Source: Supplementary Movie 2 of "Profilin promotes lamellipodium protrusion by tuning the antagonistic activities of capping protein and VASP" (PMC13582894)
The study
The authors use CRISPR/Cas9 genome editing in B16-F1 mouse melanoma cells to disrupt the gene for profilin 1 (Pfn1), a protein that binds actin monomers, alone or together with other actin regulators. They then examine cell protrusions, the actin cytoskeleton and cell movement.

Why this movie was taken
It is an example of the random migration assay, in which individual cells moving on laminin are tracked for up to 10 h. It is phase contrast only, with no fluorescent marker, so grey levels and bright halos do not report any particular protein. Four fields are shown side by side, labelled from left to right: B16-F1 (unedited wild type), Pfn1-KO#6, Pfn1-KO#10 and Pfn1-KO#20 (three independently generated Pfn1 knockout clones). The printed clock runs from 0 to 600 min over 121 frames, which works out at about 5 min per frame. Scale bar 100 µm.

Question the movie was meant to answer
How do cells of the wild-type line and of the three Pfn1 knockout clones behave and move over 10 h?

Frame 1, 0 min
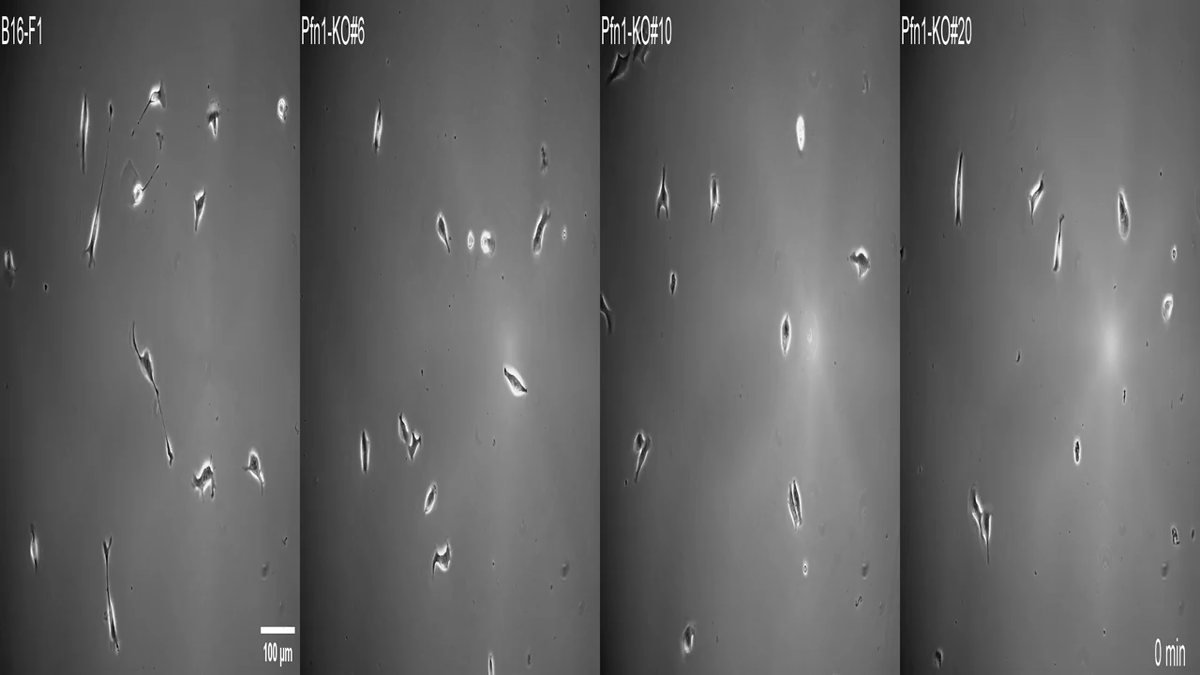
Melanoma cells sit sparsely enough on laminin for each to migrate largely on its own. In a crawling B16-F1 cell, integrins grip the laminin while Arp2/3-branched actin networks and other filaments push out a flat lamellipodium at the front; myosin contraction and adhesion release then bring up the rear. Profilin 1 is known to bind actin monomers, promote their ADP-to-ATP exchange, and deliver them to growing barbed ends, notably through formins and Ena/VASP. Losing it should therefore test how far protrusion and crawling depend on this monomer supply, with three independent clones guarding against a quirk of one line.

All four populations are already attached and mostly spread. Several wild-type cells are strongly polarised: some spread a thin, fan-like sheet at one end, and others trail long, slender processes, probably rear tails that have not yet released. The knockout cells are mostly shorter spindles or compact, irregular shapes, with fewer long tails, although the image seems squeezed sideways, exaggerating lengthwise elongation. They still adhere and elongate, so these do not strictly require Pfn1. A few bright, rounded cells, in both wild type and knockouts, may be dividing or weakly attached. One frame cannot show speed or direction, so any motility defect remains open.

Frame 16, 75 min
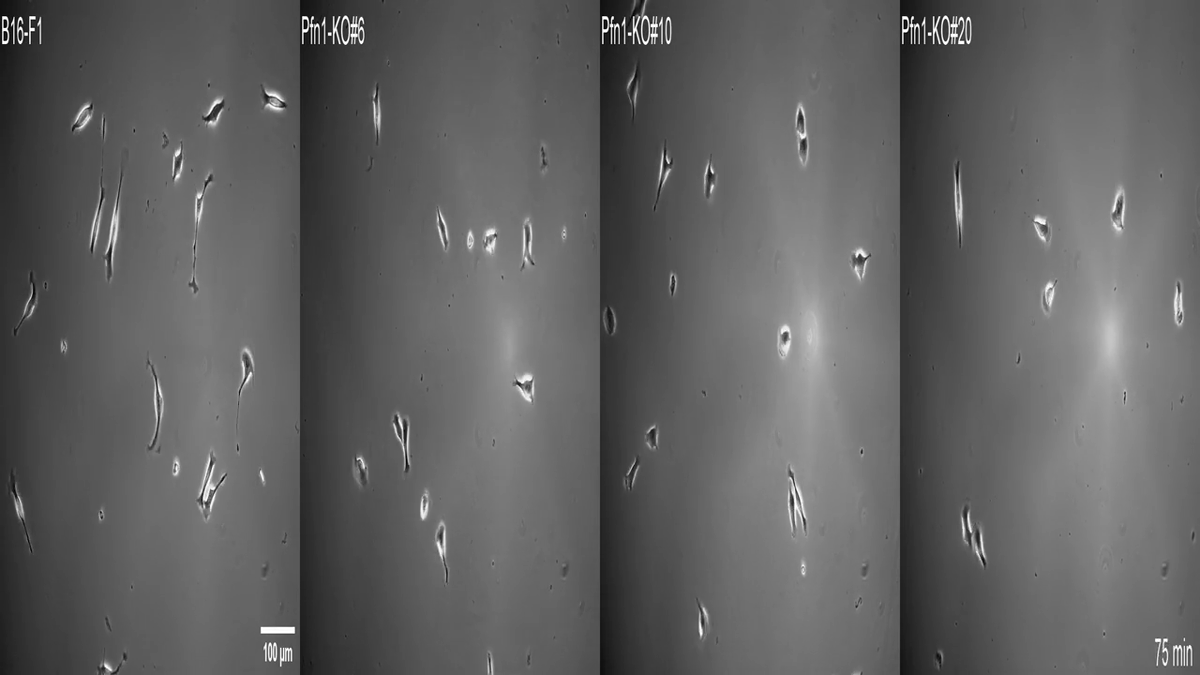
Profilin 1 is not essential for crawling, but some wild-type cells are so far turning protrusion into travel more readily. A few B16-F1 cells relocate by roughly 70–100 µm or turn: one withdraws its fan-like lamellipodium, puts a new sheet out on the opposite side within about 40 min, then stretches into a spindle, which implies fast rebuilding of branched actin at a new front. Another draws a long thin tail behind it. In at least two wild-type cells the far end of a slender process stays put as a small isolated body, probably torn off where adhesions outlasted contraction, which fits the earlier idea of unreleased rear tails.

Most knockout cells change shape yet stay near their starting places, most clearly in #10. A small, compact body in #20 behaves differently: it glides about 310 µm in 60 min, near 5 µm/min, without a spread front, and then touches another cell. Its neighbours move several times more slowly, so it may be a motile fragment or a loosely attached drifting cell rather than an ordinary crawling cell. Cells divide in both genotypes: a B16-F1 cell rounds by 30 min, is two-lobed from 35 min and respreads as two by 75 min, and the bright rounded #10 cell splits into two daughters that stay adjacent, so Pfn1 loss did not block this cytokinesis.

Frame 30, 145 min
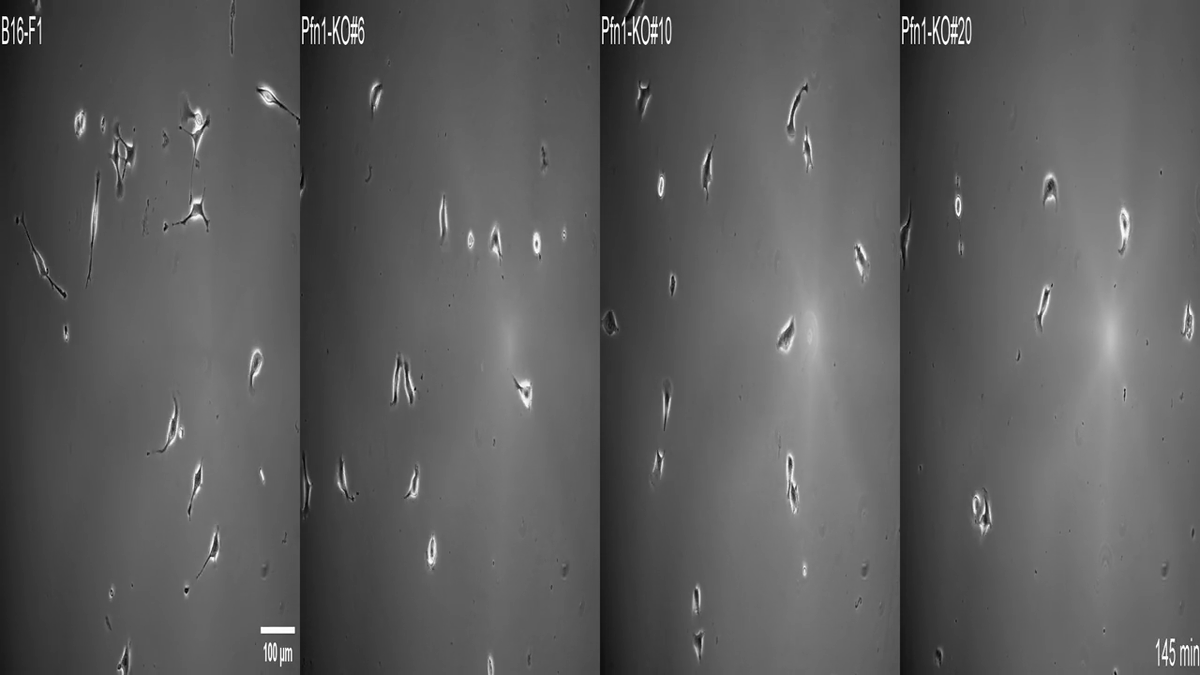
Both genotypes keep cycling between crawling and dividing, so Pfn1 loss has not stopped the mitotic actin machinery. One long wild-type spindle cell collapses into a bright ball by about 95–100 min, elongates into two lobes, and its daughters are respreading side by side by 145 min. A second wild-type cell near it pulls in its ends, is round by 120 min and two-lobed by 130 min. A #10 cell follows a similar course. The #20 spindle rounds within about 10 min, leaving remnants along its former axis, probably retraction fibres; this and new rounding in #6 and #10 may be mitotic entry, but no division is visible there yet.

Wild-type cells still remodel processes over longer distances: one pulls in a very long extension and becomes a three-armed cell, while another reverses which end bears its tail. Knockouts mostly make shorter adjustments. Two #20 cells touch near 110 min and then part, suggesting contact repulsion. Some active wild-type cells gain little net distance, so the travel gap is less clear here.

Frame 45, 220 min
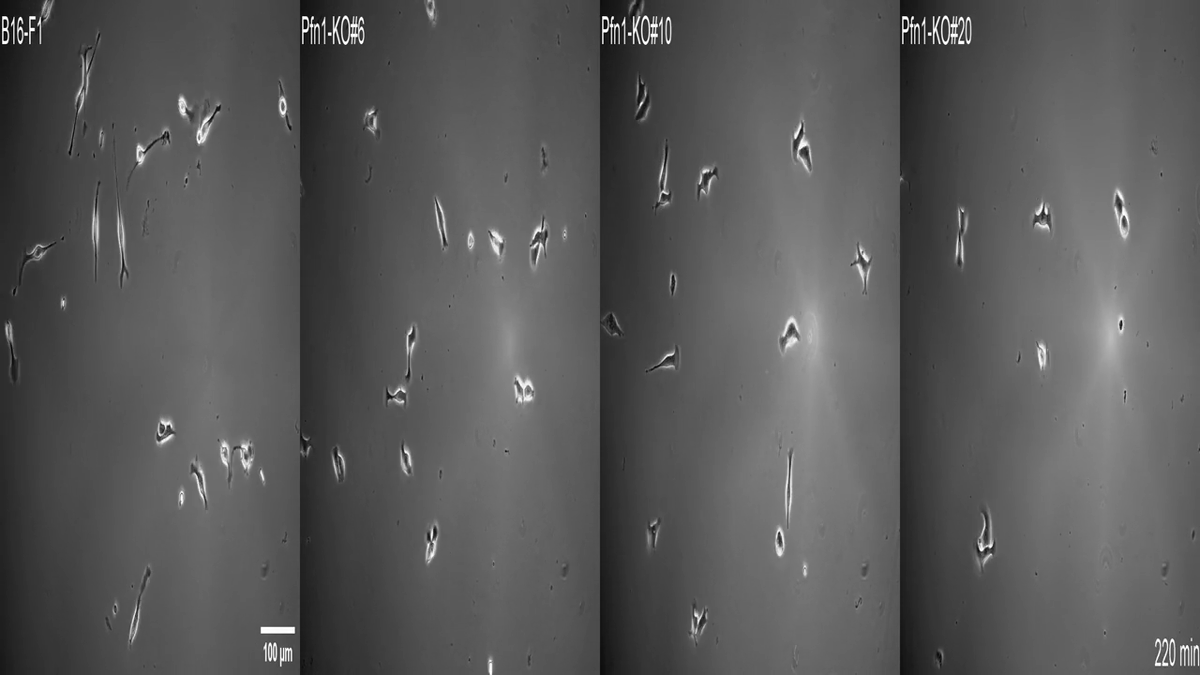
Wild-type cells again couple front extension to cell-body transport more effectively, and the contrast in travel looks clearer than at 145 min. The two B16-F1 daughters that were respreading together separate by 160 min: one becomes three-armed, while the other advances behind a thin leading sheet and draws its rear into a very long tail by 220 min. Front protrusion and contractility have probably moved its body faster than its rear adhesions could release. In the lower group, two other wild-type cells approach from opposite sides and meet by about 210 min.

Knockouts mostly stay near their earlier positions, though loss of Pfn1 does not abolish elongation: two overlapping #10 cells part by about 205 min, one rounding up and the other remaining as a spindle about 80 µm long, which the sideways squeeze makes look more slender than it is. Two #6 cells that had lain side by side part only modestly. A second small, compact #20 body crosses the field at about 5 µm/min, too fast to be taken as ordinary crawling.

Division now explains most of the rounding. The #20 spindle is two-lobed by 160 min, the rounded #10 cell by about 150 min, and four #6 cells give adjacent pairs by about 190 min. A second #20 cell rounds near 195 min and is two-lobed by 220 min, and a wild-type cell is two-lobed by 180 min. Such pauses also limit net travel, so displacement alone does not isolate a crawling defect.

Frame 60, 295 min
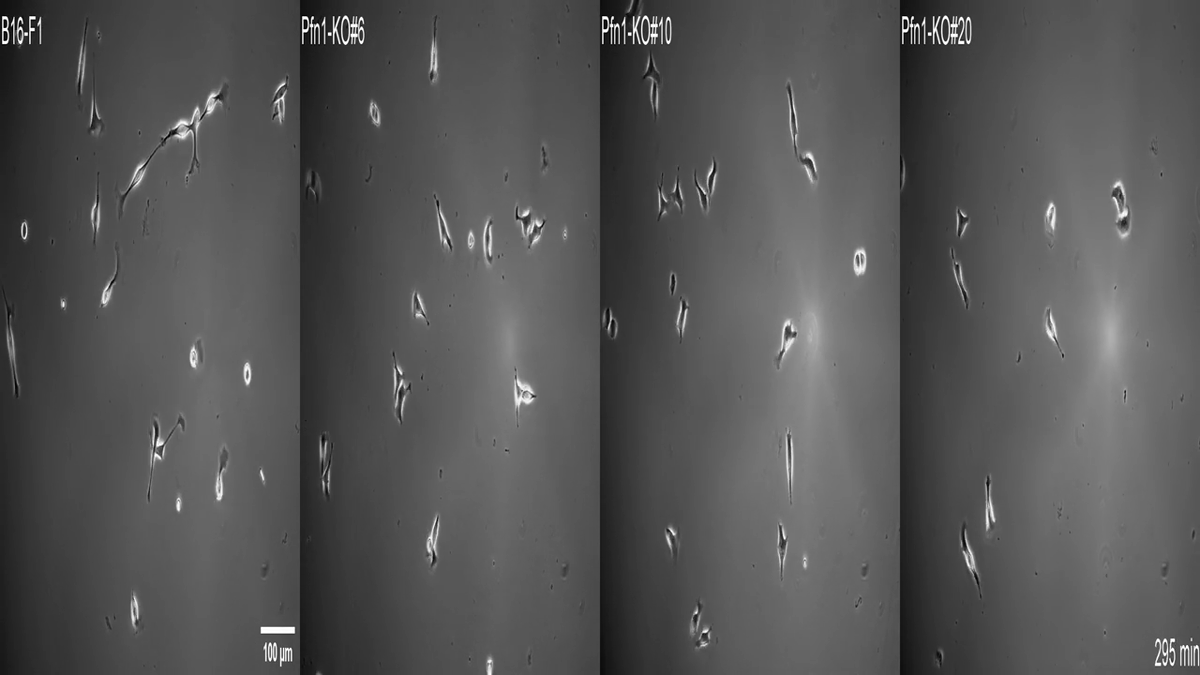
Wild-type cells still convert protrusion into the longer moves, and here one resolves its lagging rear. The long-tailed B16-F1 cell advances behind a forked front while the end of its tail touches the tip of a neighbour. The tail lets go between 275 and 280 min and shortens to a stub by 290–295 min; the fork disappears and the cell becomes compact, probably because its rear hold gave way and contraction pulled the tail in. That neighbour and other cells are now stretched end to end in a chain, whereas the pair that met in the lower group has parted by about 250 min, so contact has no fixed outcome. Two cells round up after moving away from the lower group; they may be entering mitosis, but neither has divided yet. Elsewhere a wild-type cell already round at 220 min is two-lobed by 240 min, and its daughters stay overlapped.

Knockout cells mostly make local moves. The #10 spindle stays about 65–85 µm long almost in place for the whole interval, showing that elongation without Pfn1 need not produce travel. Division continues: one #10 cell rounds by 240–245 min, is two-lobed by 255–260 min and becomes two spindles, and another has just become two-lobed. In #20, the overlapping pair near the bottom resolves into two cells, which move modestly apart.

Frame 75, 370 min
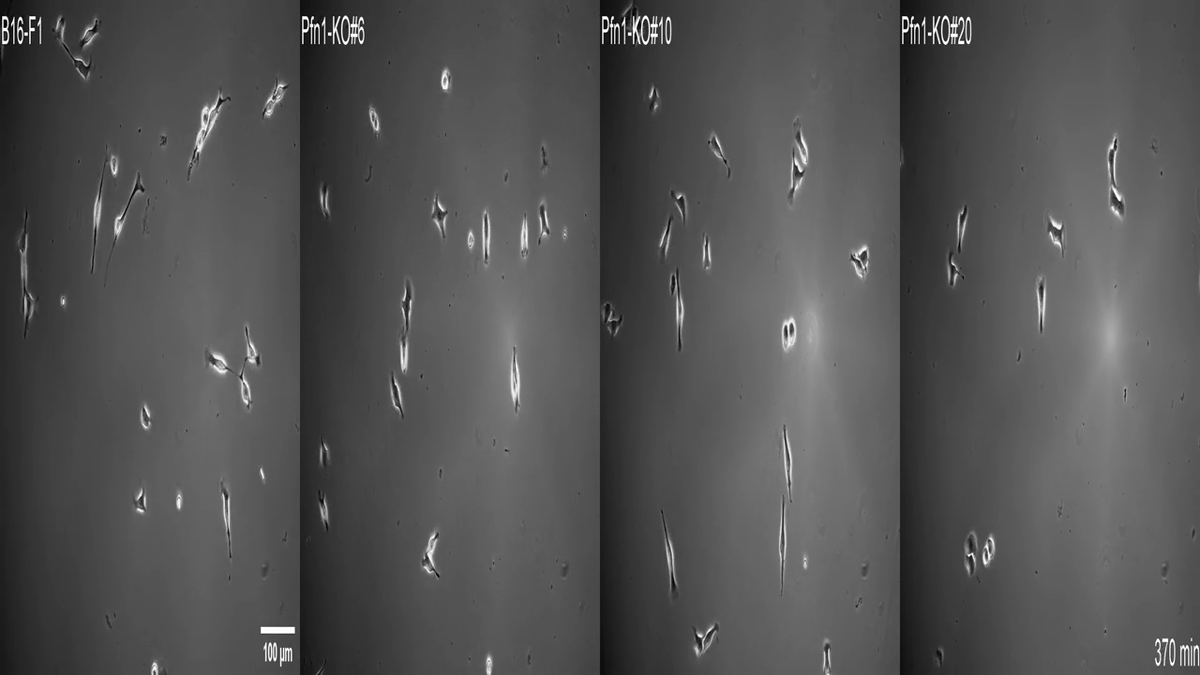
Wild-type cells keep remaking contacts and fronts while they travel. The B16-F1 chain breaks by about 330 min: its long end cell leaves after meeting the formerly long-tailed cell, while the remaining cells draw into a compact cluster. Contact therefore neither always repels nor holds these cells together. Another wild-type cell crawls down to the field edge. Of the two rounded cells, one is two-lobed by 300–310 min and its daughters soon respread; the other respreads as a single cell and meets them by 360 min. A #20 cell also becomes compact and re-elongates without dividing, so rounding alone does not prove mitosis.

Knockout cells mostly lengthen and regroup locally: in #10 a second cell, now a spindle about 100 µm long, lies end to end with the first. A #10 cell rounds near 345 min and is two-lobed by 365–370 min, probably completing cytokinesis. The two lower #20 cells round one after the other, near 325 and 340 min, and become two-lobed by 340 and 365 min, so both are dividing.

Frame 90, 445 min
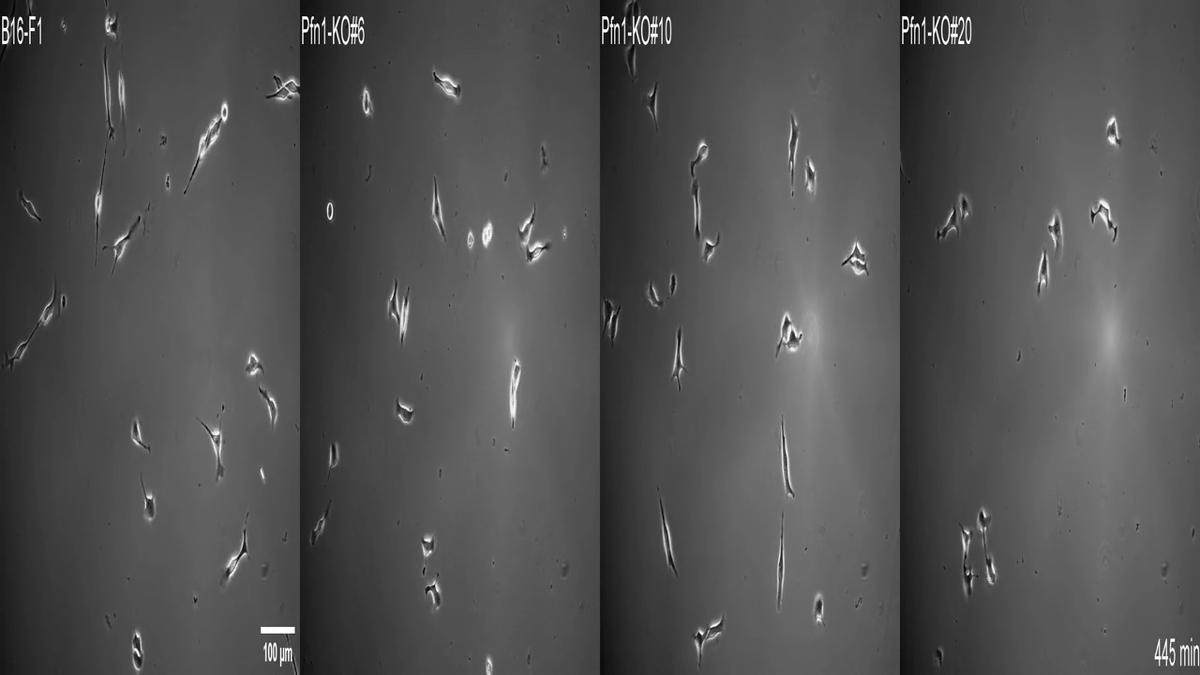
Wild-type cells again couple a new front to rear release. The forked B16-F1 cell reverses polarity: its broad upper end tapers while a small fan spreads at the opposite, formerly thin end by 395–410 min. The old front becomes a long tail, which tears between 435 and 445 min; its tip stays put as an isolated body, so adhesion there probably outlasted contraction. This supports the torn-tail reading at 75 min. Another wild-type cell leaves its group, crawls off as a long spindle and pulls in its tail by 430 min.

The elongated #10 cells hardly move. In #20 the lower pair becomes four bodies, supporting two divisions, and the two-lobed #10 cell respreads as adjacent daughters. In #6, two daughters born at about 175–190 min have stayed in contact ever since: they pull apart to a thin connecting strand at 395–410 min and draw together again from 420 min. They may still be bridged or may simply adhere, which phase contrast cannot tell. Another #6 cell rounds by 420 min and is two-lobed at 440–445 min, so it is in cytokinesis.

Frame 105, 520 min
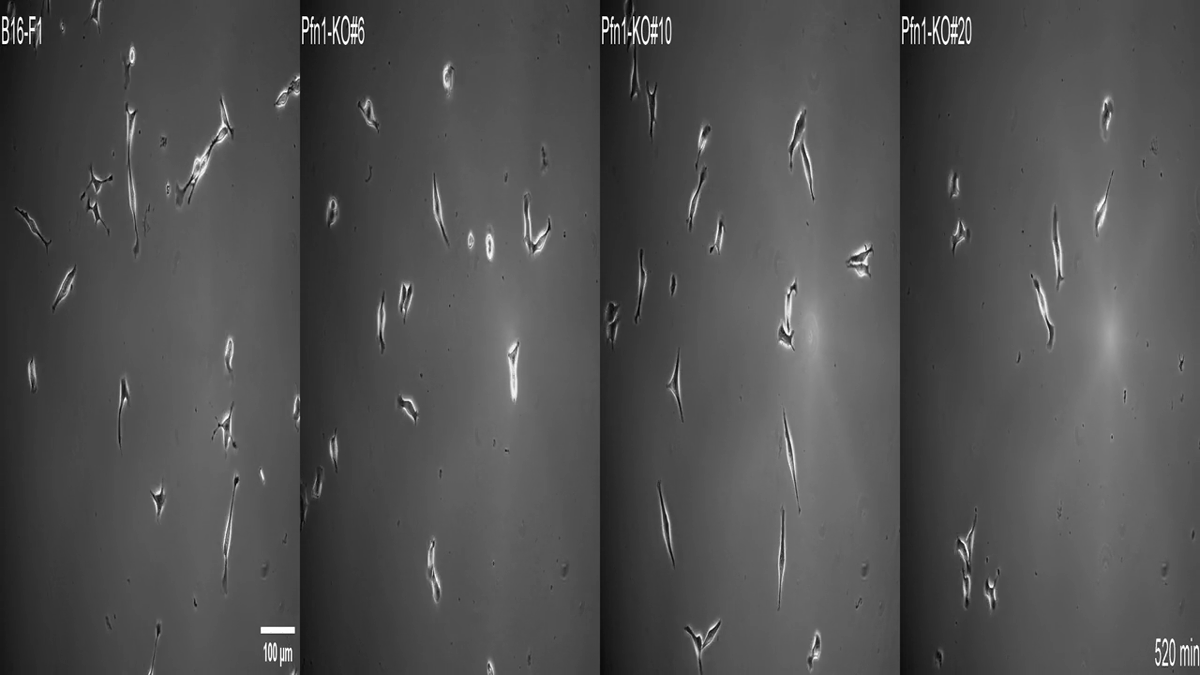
Rounding serves two programmes here: mitosis and contractile retraction between bouts of crawling. By 460 min three neighbouring wild-type cells have pulled in long extensions and become compact. One is a spindle that had held its place to within about 30 µm since roughly 95 min, so wild-type cells can also stay elongated without travelling; it turns two-lobed by about 470 min, and its daughters are respreading by 495 min. As it rounds it briefly leaves part of its process behind, probably on retraction fibres. The other two simply re-elongate and are lined up end to end by 500–510 min, so they most likely contracted, released and then built new fronts. Elsewhere, two wild-type cells near the left edge part in opposite directions.

The knockouts show both outcomes and perhaps a third. A #6 cell rounds by 460 min and gives two adjacent daughters by 485 min, whereas a #20 cell rounds and respreads as one spindle. The #6 cell that was in cytokinesis at 445 min stays two-lobed to about 460 min, but from 470 min it is a single round body. Its furrow may have regressed, as reported for a few divisions of Pfn1-null RPE1 cells (PMC9813376), or one daughter may lie over the other. The elongated #10 cells still scarcely travel. Two #6 sisters stretch into a line, then draw into one compact mass by 495 min; they may be overlapping or still bridged.

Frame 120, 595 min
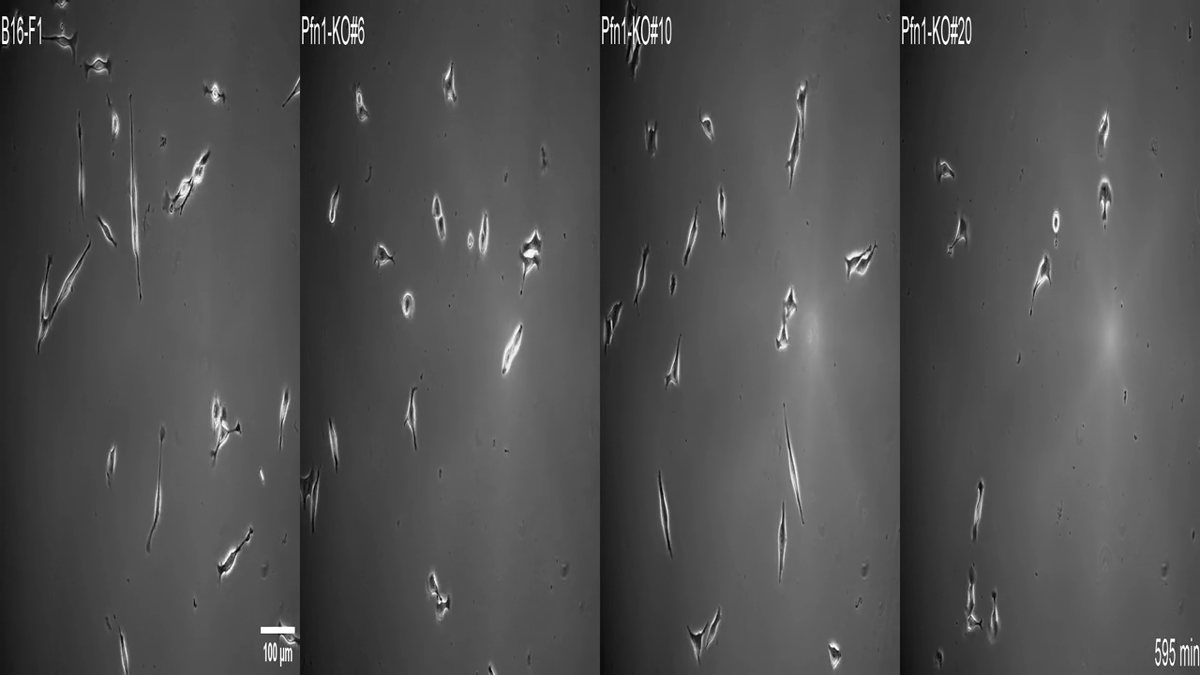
Wild-type cells are still making and breaking contacts as they travel. The two branched newborn cells part by about 545 min: one stretches into a slender spindle, while the other stays short, so both rebuilt polarity soon after division. The end cell of the B16-F1 chain bends outward by 580 min, is free by 585 min, and lies as a short bipolar cell beyond the shortened group at 595 min. What looks like one very long wild-type cell is probably two: the upper of the end-to-end pair rounds at 525 min and slides onto the lower, and the overlapping cells then span about 200 µm.

The elongated #10 cells again hardly move. Yet one #6 spindle advances about 85 µm before spreading into a multi-armed shape, and a #20 cell leaves the lower group. Another #6 cell rounds at 545 min and is two-lobed by 565 min. The #6 body whose furrow may have regressed respreads from about 570 min inside one outline with two dark bodies, either a binucleate cell or two cells tightly overlapped. The rounded #6 body at 595 min forms where two daughters born near 480 min had stayed distinct until about 575 min, so overlap or fusion is likelier than a new mitosis. A newly rounded #20 cell could be entering mitosis.

Over the 10 h, Pfn1 loss permits adhesion, polarisation, division and some crawling, but usually with shorter relocations: about 29 µm per hour for the wild type at the median, against about 15, 13 and 25 µm for #6, #10 and #20. Reduced efficiency of protrusion-driven transport is a plausible cause, clearest here in #10 and #6 and doubtful in #20.

